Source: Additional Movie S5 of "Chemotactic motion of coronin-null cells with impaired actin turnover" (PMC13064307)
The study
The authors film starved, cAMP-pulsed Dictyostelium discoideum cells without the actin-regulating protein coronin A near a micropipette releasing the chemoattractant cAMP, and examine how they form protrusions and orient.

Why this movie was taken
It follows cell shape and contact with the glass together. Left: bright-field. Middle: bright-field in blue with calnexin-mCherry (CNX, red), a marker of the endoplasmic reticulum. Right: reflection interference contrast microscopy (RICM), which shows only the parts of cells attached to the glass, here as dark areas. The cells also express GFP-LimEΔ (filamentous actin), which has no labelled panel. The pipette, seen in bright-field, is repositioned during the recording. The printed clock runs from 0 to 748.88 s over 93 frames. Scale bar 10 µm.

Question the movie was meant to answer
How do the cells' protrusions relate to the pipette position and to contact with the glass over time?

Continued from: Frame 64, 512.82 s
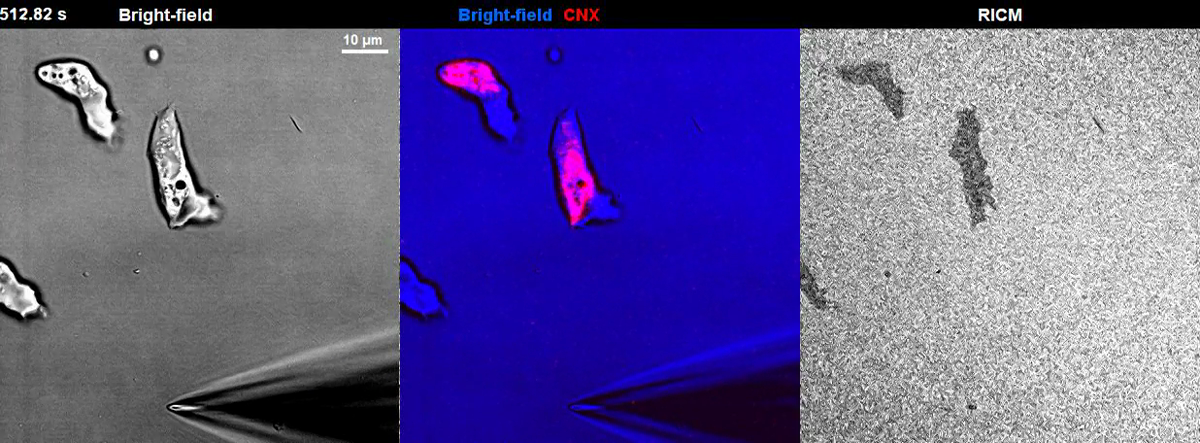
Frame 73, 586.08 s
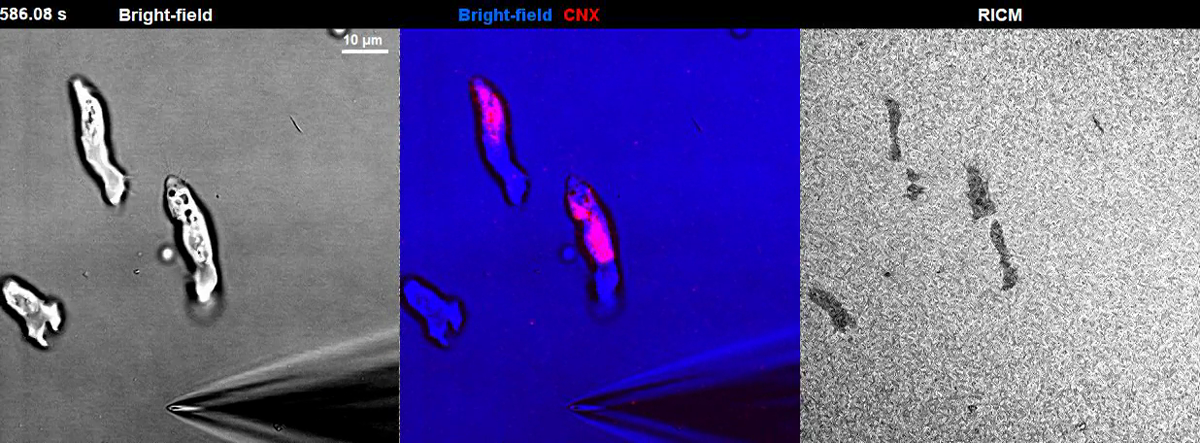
The leading cell has completed its turn by reversing polarity: the flank lobe became the front and the old front became the tail. By 537 s the lobe points broadly toward the source, while a competing knob on the opposite flank touches the glass briefly, then withdraws. Contact again did not secure a protrusion. The new front gains its first isolated patch at 537 s and a second by 553 s; these grow into a strip by 570 s, separated from the rear footprint by an unattached bridge. The rear footprint then shrinks, probably through myosin II contraction and detachment. Calnexin-marked ER crosses the bridge as the front anchors, leaving vacuoles behind. The front is about 25 µm from the pipette, with a raised, blurred tip reaching a few micrometres farther.

The second cell straightens and advances about 14 µm almost directly toward the source, its raised front touching first at one spot, then two patches. The third cell's front forks. Its nearly complete body shows no calnexin, so it probably lacks the marker and its front cannot be read for ER exclusion.

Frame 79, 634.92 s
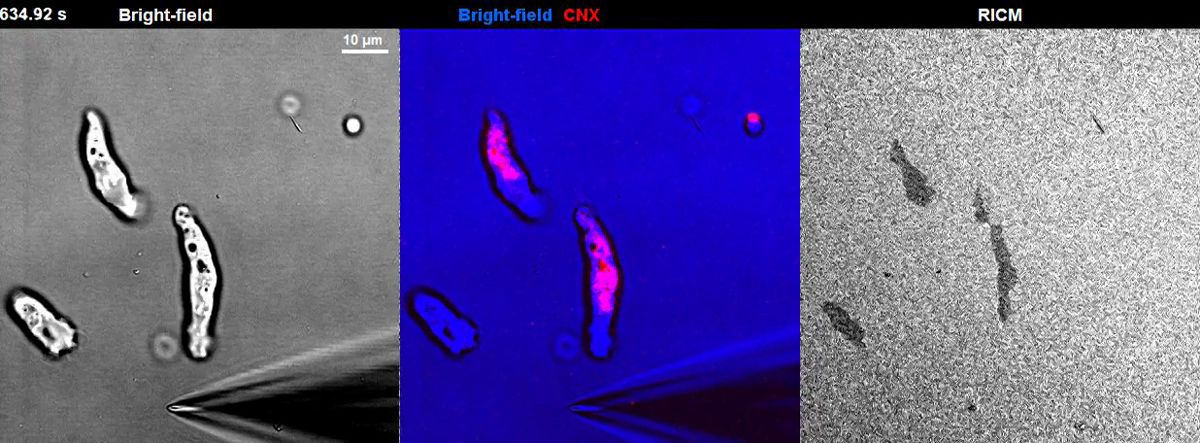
The leading cell consolidates its reversed polarity, lowering its raised tip and crawling some 10 µm beyond where that tip had reached, to within about 12 µm of the pipette. About two-thirds of that comes before 610 s, when a contact spot ahead of the footprint enlarges and merges with it. The front then moves a further 3–4 µm with almost no new contact, leaving about 8 µm of its tip unattached, so protrusion again outruns adhesion. The old footprint shrinks to a narrow wedge and the rear follows by only about 6 µm, stretching the cell. Calnexin-marked ER moves up behind a still ER-free tip, and the vacuoles left behind earlier now follow into the body.

In the second cell, front patches grow and join the rear strip by 602–610 s. Its front then stalls, aimed slightly off the source, while the rear closes up by about 8 µm, probably through myosin II contraction. A tongue of ER advances around 618 s, supporting a loosened barrier in stalled fronts, though contraction of the rear could also push the ER forward. The third cell fills the cleft in its fork, resolving it into one blunt front.

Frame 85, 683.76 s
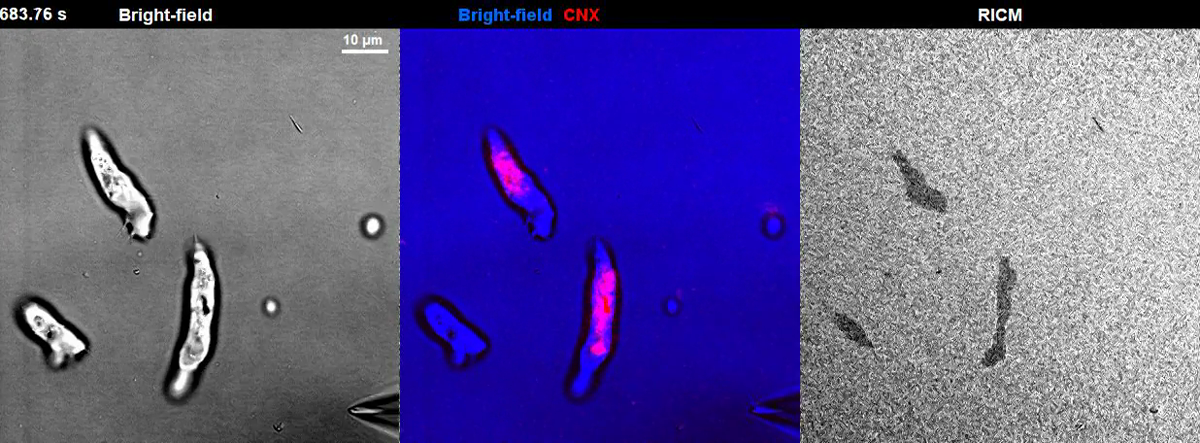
The leading cell turned its front onto the source, closed to about 6 µm by 667 s, and kept going until the gradient was moved again. Its ER-free tip first widened toward the pipette at 643 s as a small contact spot appeared ahead of the main footprint. That spot grew and joined it by 667 s, while the separate rear patch vanished by 651 s. Front traction and rear release thus overlap. The front advanced about 9 µm and the rear some 7 µm. Calnexin-marked ER kept pace, but the last 6 µm or so of the tip remains unattached.

The second cell moved about 4 µm; thin projections at its front became a blunt, ER-poor lobe bent toward the pre-675 s source. The third cell's cleft reopened from 651 s, so its fork had not stably resolved; only the more pipette-facing prong has a footprint.

The pipette shifted aside by 675 s and by 683 s lay about 37 µm to the leading cell's other flank. No cell has visibly turned, probably because too little time has passed.

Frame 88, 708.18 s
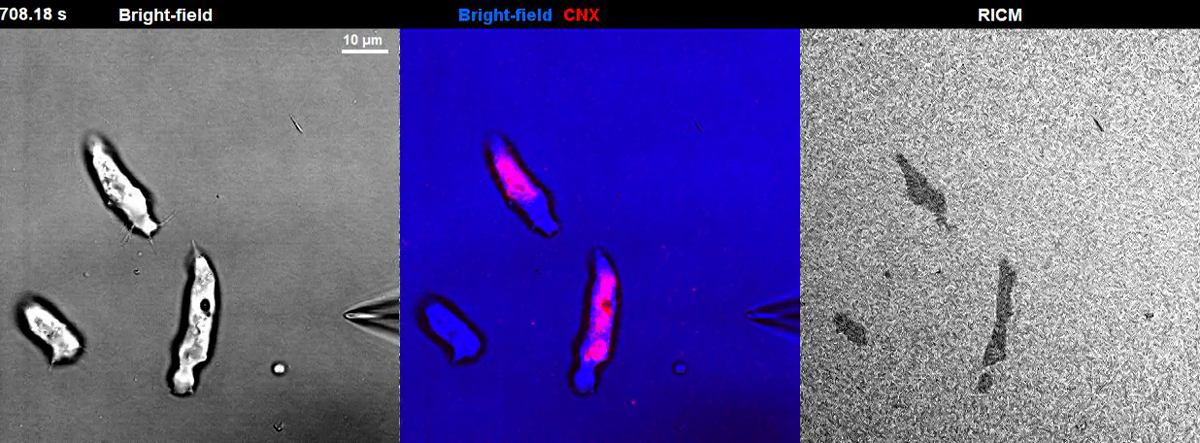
None of the cells has yet built a front toward the moved source; all three are reshaping the fronts they already had. The pipette moves again before 691 s and then stays about 28 µm from the leading cell's flank. That cell's raised tip stops advancing and rounds into a knob. By 708 s it touches the glass at a patch separate from the main footprint, although it points away from the source, so attachment again follows protrusion without marking the right direction. Calnexin-marked ER shifts about 1 µm forward, slightly shortening the ER-free tip, as in earlier stalled fronts.

The second cell's bent lobe shrinks to a narrow tip nearer the pipette-facing side, still about 30° off target. A slim contact extends 3–4 µm beneath it, mostly by 700 s, and its rear closes up by 2–3 µm. Thin spikes beside the tip could be filopodia or retraction fibres. The third cell's fork disappears as its outer prong shrinks, and its footprint becomes more compact. Weakened old fronts could reflect altered receptor input, but a chance stall remains possible.

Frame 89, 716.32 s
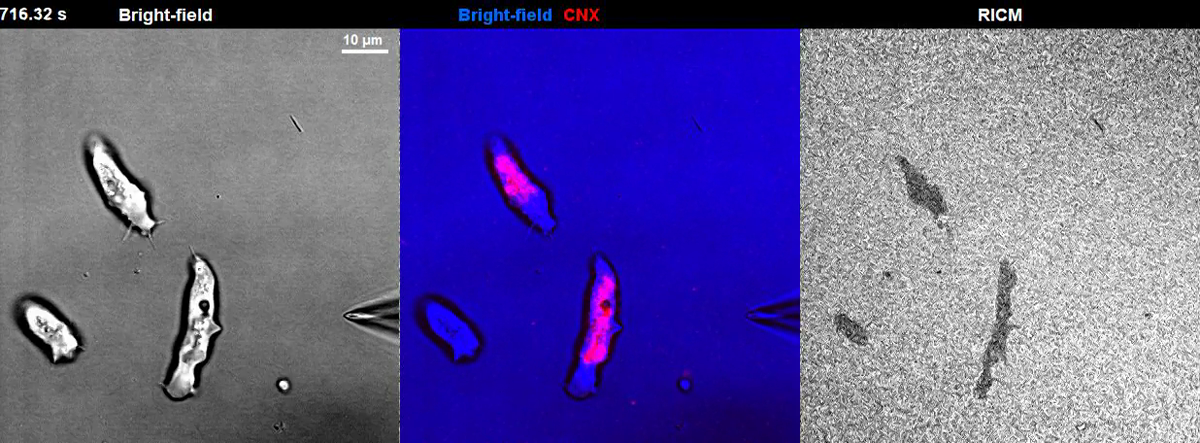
The leading cell has put out its first protrusion toward the moved source, while keeping its old front. A small, pointed, ER-free projection, about 2 µm long, appears on the mid-body flank facing the pipette, aimed almost directly at the tip. Fresh receptor signalling may have started actin assembly there, although one frame cannot show whether the projection will last, and without LimEΔ a small bleb is not excluded. RICM shows at most a slight bulge in the footprint beneath its base, so the projection is probably not yet firmly attached.

Meanwhile the old front's isolated contact patch joins the main footprint, and its rounded knob spreads into a blunter end with short spikes. The cell is therefore strengthening its grip where it points away from the source while protruding toward it elsewhere, so contact again does not mark the right direction. Calnexin-marked ER stays out of both sites.

The second and third cells barely change and have not yet turned.

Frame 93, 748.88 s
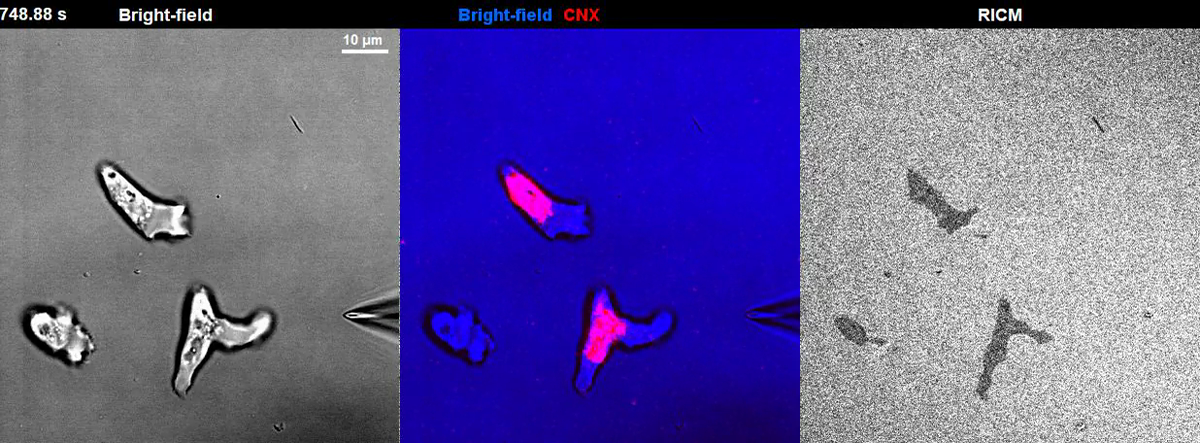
The leading cell turns its flank projection into a new front, so the redirection begun at 716 s has held. The projection lengthens by about 3 µm per frame to roughly 12 µm, aiming slightly off at first and then curving toward the pipette, now about 15 µm away. Such steady growth favours actin assembly over a single bleb, although repeated bleb steps could be missed at this frame interval. An isolated contact forms beneath it at 740 s and joins the footprint by 748 s, leaving about 5 µm of tip unattached. The former rear withdraws about 7 µm, probably by myosin II contraction, while the old front narrows but stays attached. Calnexin-marked ER enters the arm's base after 732 s.

The second cell swings its ER-free front past the source direction by roughly 25°, broadening it as contact fills in and the rear closes up. The third puts out rounded lobes on its pipette-facing side by 740 s, possibly blebs, with slender contact beneath.

Across the movie, cells lacking coronin A reorient repeatedly; protrusion usually precedes attachment, and attachment alone does not set direction.

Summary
A starved *Dictyostelium* cell normally senses cAMP through surface receptors that bias actin assembly toward the source, while myosin II contracts the rear. The first cell, lacking coronin A, began with competing extensions and no committed front (0–41 s). By 138 s a raised lobe pointed roughly toward the pipette. Its tip touched the glass by 171 s, the rear footprint shrank by 220 s, and the cell then crawled toward the source, correcting an off-course turn by 390 s.

The pipette left its first position by 407 s and lay behind the cell by 439 s; the front stalled. A flank lobe appeared at 472 s, and by 586 s this lobe led while the old front had become the tail. The second cell bent a front round by 505 s. After further moves from 675 s, the first cell grew a flank projection from 716 s, reaching about 12 µm by 749 s. Calnexin-marked ER stayed out of advancing fronts and followed the body.

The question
The movie answers partly. Cells repeatedly placed productive protrusions roughly toward the pipette, but after delays of tens of seconds and often from a flank (472–586 s, 716–749 s). Protrusions usually extended first and gained contact later, at isolated patches that enlarged or joined the main footprint (171–220, 537–570, 740–748 s). Contact preceded body advance and rear release, consistent with traction, but did not set direction: attached fronts pointing away from the source were abandoned or bypassed (358–390, 455–586 s). This fits work in which adhesion-driven Scar/WAVE phosphorylation tuned pseudopod lifetime rather than initiation (PMC7425996). The second cell's attached lobe outlasted its unattached arm (464–496 s), an association only.

Coronin A's role cannot be judged here. Pulsed cells lacking it were reported to chemotax normally (PMC7073074). One wild-type cell in the study's first movie showed LimE-rich flank protrusions within about 15 s of a pipette move, but the pipette was closer and contact was not imaged. Without a LimEΔ panel, protrusion type also stays open; in a companion movie of coronin-null cells, an organelle-poor front was brighter for actin and LimE than the granular body, which fits an actin-rich front but could partly reflect the lack of organelles.

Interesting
1. The ER-free zone shrinks when a front slows and lengthens when it runs: about 3 µm was lost in the first, non-advancing protrusion (0–41 s), 13 to 7 µm in slow crawling (244–285 s), back to about 9–11 µm in faster advance, then about 10 to 5 µm after the reversal (423–456 s). A front actin network that excludes organelles may thin when protrusion stops, or the contracting rear may push the ER forward. Between 439 and 456 s the ER advanced with both ends fixed, favouring the first. I am fairly sure of the pattern, less of the cause. Imaging LimEΔ with calnexin, and adding latrunculin locally, would test it.

2. Elongated cells sometimes held two separate footprints joined by an unattached bridge (171–203, 553–586 s), and the rear one then shrank. Front grip may permit or trigger rear release. The sequence is clear, causation is not. Traction-force microscopy, or less adhesive glass, could test whether rear release waits for front grip.

3. After the first reversal, the leading cell grew a front near its former rear, whereas the second ringed its front with rounded lobes before redirecting it. Prior polarity or gradient steepness may choose the route. With so few cells I am unsure; controlled reversals on many cells, with Ras or PIP3 reporters and wild-type controls, would tell.

